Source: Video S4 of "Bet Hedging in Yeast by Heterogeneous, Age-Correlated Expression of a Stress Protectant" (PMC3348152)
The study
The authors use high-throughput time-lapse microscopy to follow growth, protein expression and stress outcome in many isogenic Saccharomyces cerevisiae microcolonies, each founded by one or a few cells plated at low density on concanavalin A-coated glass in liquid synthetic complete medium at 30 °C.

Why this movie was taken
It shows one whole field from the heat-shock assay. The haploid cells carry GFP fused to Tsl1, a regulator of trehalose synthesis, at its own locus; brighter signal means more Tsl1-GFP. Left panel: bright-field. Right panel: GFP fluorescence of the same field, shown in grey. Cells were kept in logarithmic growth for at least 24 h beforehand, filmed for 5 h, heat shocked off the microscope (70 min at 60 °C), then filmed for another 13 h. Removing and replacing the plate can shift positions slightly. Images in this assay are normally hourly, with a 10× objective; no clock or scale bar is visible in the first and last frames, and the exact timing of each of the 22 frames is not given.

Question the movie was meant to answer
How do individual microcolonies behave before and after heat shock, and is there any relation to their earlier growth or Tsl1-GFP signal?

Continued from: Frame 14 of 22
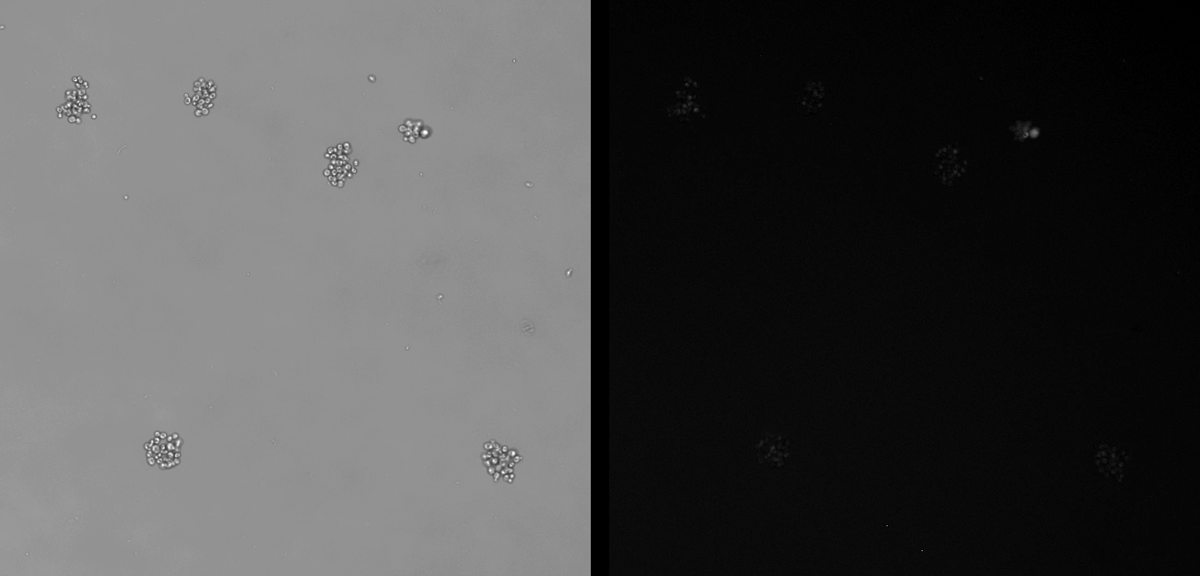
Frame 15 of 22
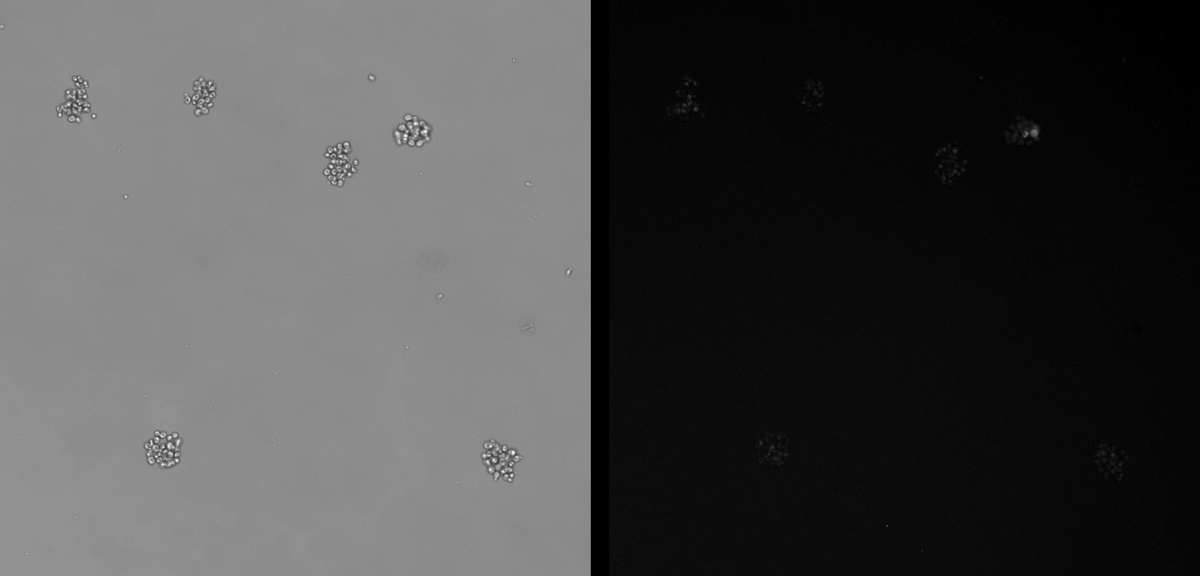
The surviving lineage is now proliferating strongly, going from about ten visible cell bodies to nearly twenty and forming a rounded colony. Part of this gain may be overlapping cells settling into one layer, but the colony's spread, over 1.5-fold in one interval, shows real new mass. At least one member of the once-slow group therefore kept its capacity for rapid division, and its descendants do not inherit the slowness.

The new bodies carry only faint Tsl1-GFP, while the highest signal remains in the same two old cells: the round one near the outer edge and the smaller crescent-marked one just inside it. This fits old protein retained in the original cells while growth dilutes it among descendants. Blurred bodies of intermediate brightness now flank the round cell on its outer side. They could be its own buds, which would mean it too is recovering, or descendants pushed around it.

In the other colonies, every cell keeps its position, with no new buds. They are probably dead, and their faint speckled signal says little about current Tsl1 synthesis.

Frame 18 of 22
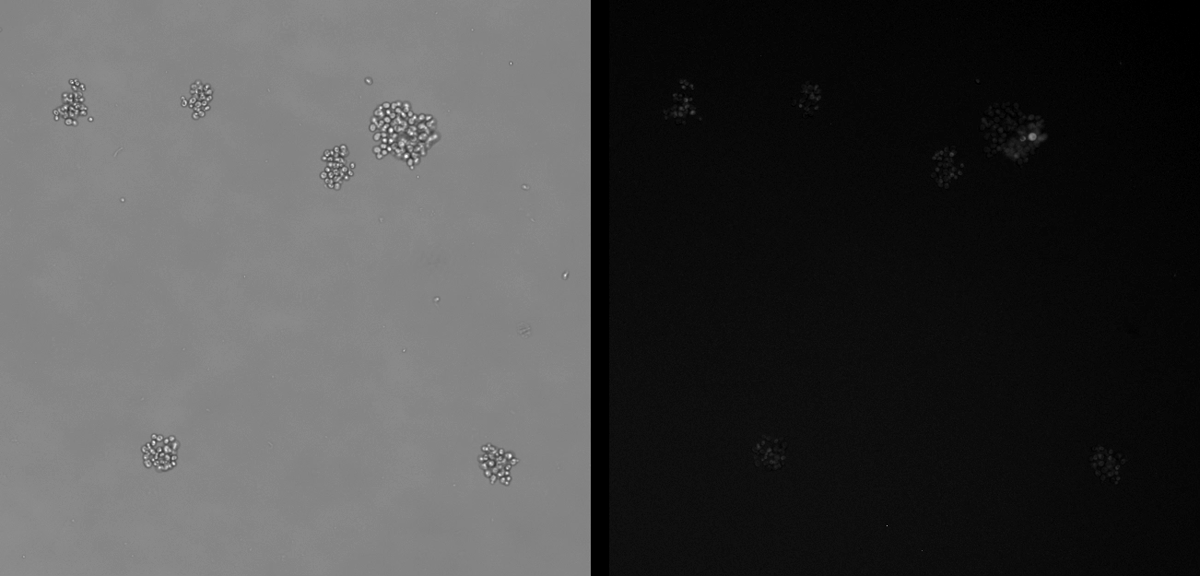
The surviving lineage is now in sustained, rapid proliferation. Its colony expands at every interval and covers roughly three times its earlier area, with perhaps 60 to 70 cell bodies crowding together and partly overlapping. That is about 1.5-fold per interval, close to the fast colonies before the shock, so the descendants show no obvious lasting growth defect. The earlier slowness was therefore a state this lineage could leave, not a heritable slow-growth mutation, and PKA signalling has probably recovered.

Most descendants carry only faint Tsl1-GFP, as expected if growth dilutes the old protein and little new is made. The two old bright cells now part ways: the round one keeps its signal, while the small crescent-marked one stays in place beside it but fades. It has not visibly budded, so loss or breakdown of its protein is likelier than dilution, and it is probably dying or dead. Hazier signal near them may reflect overlapping cells as much as Tsl1.

In the other colonies, individual cells keep their positions, and their faint signal has not fallen; it is slightly higher than just after the shock. Cells that make no new buds yet slowly brighten fit autofluorescence building up in dead cells better than active Tsl1 synthesis.

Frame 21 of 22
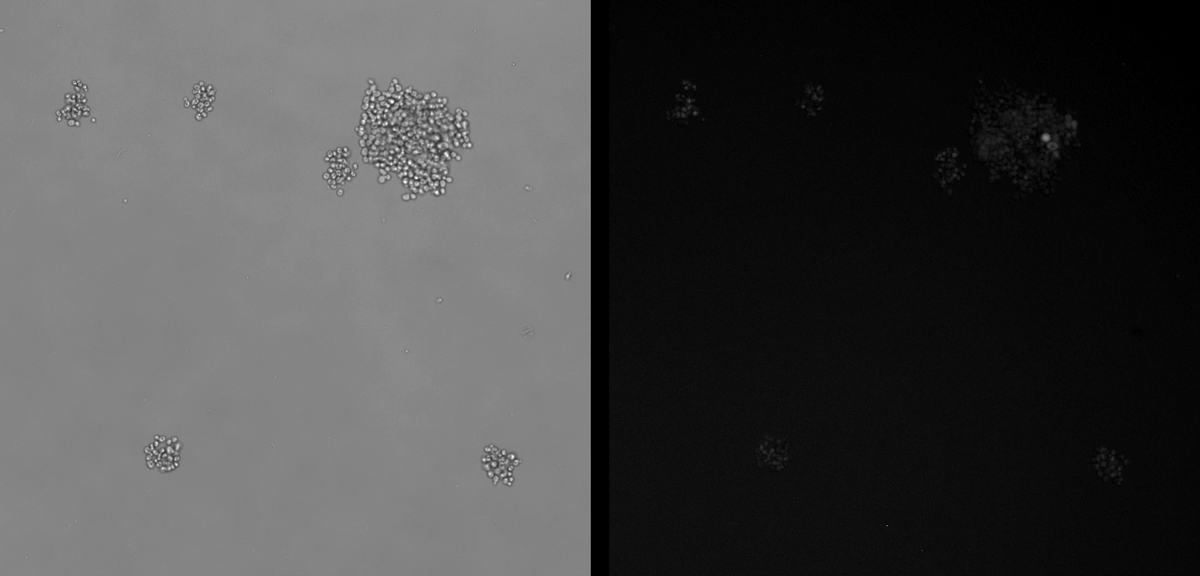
The surviving lineage keeps proliferating without visible slowing. Its colony enlarges at every interval to roughly three times its earlier area and probably holds more than 200 cells. That is about 1.4-fold per interval, or slightly more if crowded cells are stacking, so the descendants have now sustained near-normal growth for many hours. Neither lasting heat damage nor nutrient limitation is evident.

The old round cell stays bright despite this growth, and now lies farther inside the colony as descendants spread beyond it. A dividing cell should have diluted its inherited Tsl1-GFP, so it probably divides rarely or not at all, and may be dead. The crescent-marked cell has faded almost to its surroundings. Another cell beside the round one, with bright cytoplasm around a dark centre, now stands above its relatives, so a few descendants may be making Tsl1 again. Most stay faint; the broader haze could come from stacked cells as well as low Tsl1 expression.

The expanding edge now almost touches the neighbouring colony, which remains arrested apart from perhaps one loosened cell. Since the medium there clearly supports growth, that colony's failure probably lies in its own cells, most likely through heat death.

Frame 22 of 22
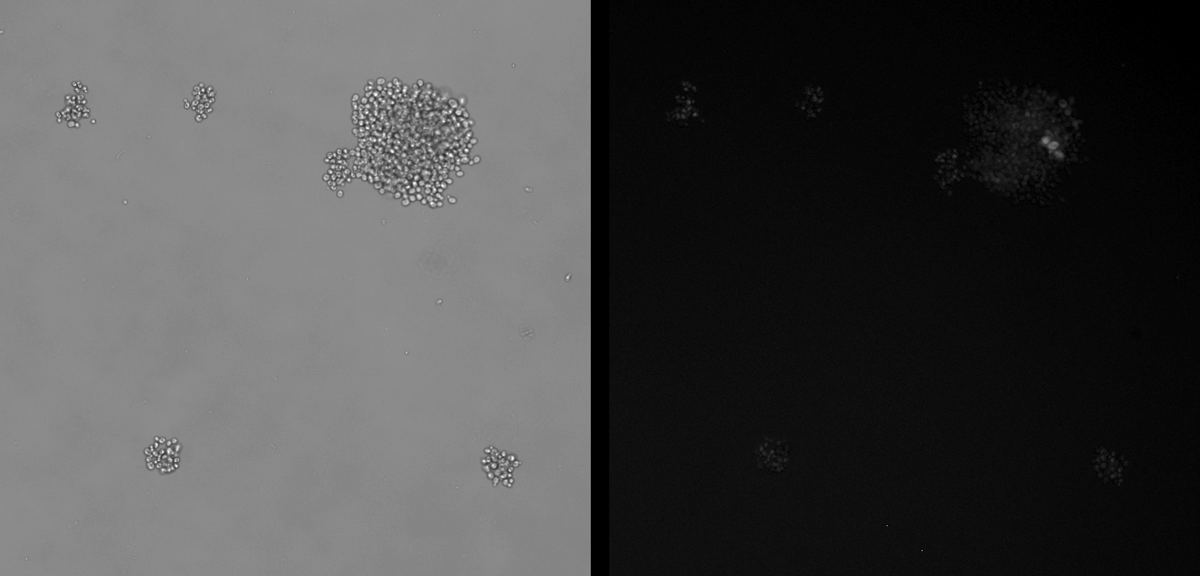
The surviving lineage is still growing and now presses against its arrested neighbour, so new cells at that contact cannot safely be credited to the neighbour. The colony's outline fills in and rounds off while its area gains about 30%. That is slightly less than before, but the blurred, crowded centre suggests that cells are stacking, so division need not have slowed.

Two or three adjacent cells now carry the highest Tsl1-GFP. The old round cell is unchanged, but two neighbours have each brightened by about three quarters in this interval under similar illumination. Retention of old protein cannot raise their signal, so they are probably descendants inducing *TSL1* again, unless they have come into better focus or others now lie on top of them.

The other colonies end without regrowth, so their cells are probably dead. They include the upper-centre clone, whose slight pre-shock Tsl1 rise brought no visible survival. In this field, the slowest, highest-Tsl1 lineage alone resumed growth. That fits a slow, reversible, stress-prepared state trading growth for heat survival, but one survivor cannot separate Tsl1's effect from slow growth or other protectants.

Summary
Isogenic yeast can divide their effort differently between growth and stress preparation. During the first 5 h (frames 1–6, roughly hourly), most founders budded repeatedly; the lower-left lineage rose from about two to twenty cell bodies while Tsl1-GFP stayed near background. One pair made only one dimmer third body, probably a bud, and accumulated Tsl1-GFP at every interval. Lower PKA signalling, releasing Msn2/4 to activate *TSL1*, is a probable cause supported by other work (PMC6241136), but neither was imaged.

Heat shock fell in the gap marked by frame 7. Afterward all lineages were arrested (frames 8–9). The slow, high-Tsl1 group probably budded first by frame 10, about 2 h after filming resumed, and renewed division was secure by frame 14. New cells appeared beside its dimmer third member; its two brightest cells showed no clear budding through frame 14. The lineage then grew about 1.3–1.6-fold per interval, passing 200 cells by frame 21, while most descendants stayed dim, consistent with dilution and little new synthesis. The formerly fast colonies added no cells to the end, about 13 h after shock, and were probably dead.

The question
The movie answers how these microcolonies behave clearly, but the general relation only partly. Before shock, five colonies within the field grew and one pair scarcely did (frames 1–6); that pair had by far the highest Tsl1-GFP. After shock, its lineage alone visibly resumed division (frames 10–22), while the five fast, low-Tsl1 colonies did not (compare frames 9, 15 and 22). One of those five combined two founders, and another colony glimpsed at the bottom edge in frame 6 cannot be scored later. Survival therefore associates with slow growth and high Tsl1 here, but only at the level of the lineage: within it, the proliferating cell was not the brightest. One survivor cannot establish a trend or show whether Tsl1, slow growth or another protectant caused survival. In other work on this system, slower growth and higher Tsl1 each predict microcolony survival (PMC6241136), and cells lacking Tsl1 survive worse (PMC3348148).

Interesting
1. The survivor's Tsl1-GFP was near background in frame 1 and rose during filming. It may have entered the stress-prepared state recently, perhaps after plating, or been slow already. The rise is certain, its trigger unknown. Filming before and after plating with Msn2 localisation and PKA reporters would test this.

2. The two bright founder cells met different fates. The round one kept its signal almost unchanged from frame 9 to frame 22, which favours retained protein in a cell that rarely or never divides; the smaller crescent-marked one faded, probably dying. Two neighbours of the round cell brightened in frames 21–22, which favours renewed *TSL1* expression, with moderate to low confidence because focus and stacking change. High-magnification lineage tracking, bud-scar and viability stains, and photoconvertible Tsl1 would distinguish these.

3. Individual cells in the arrested colonies show uneven signal after shock that slowly strengthens (frames 9–22). A gradual rise in cells that never bud favours autofluorescence over Tsl1 made during warming, though with low confidence. A GFP-free strain given the same shock, plus a viability dye, would separate them.

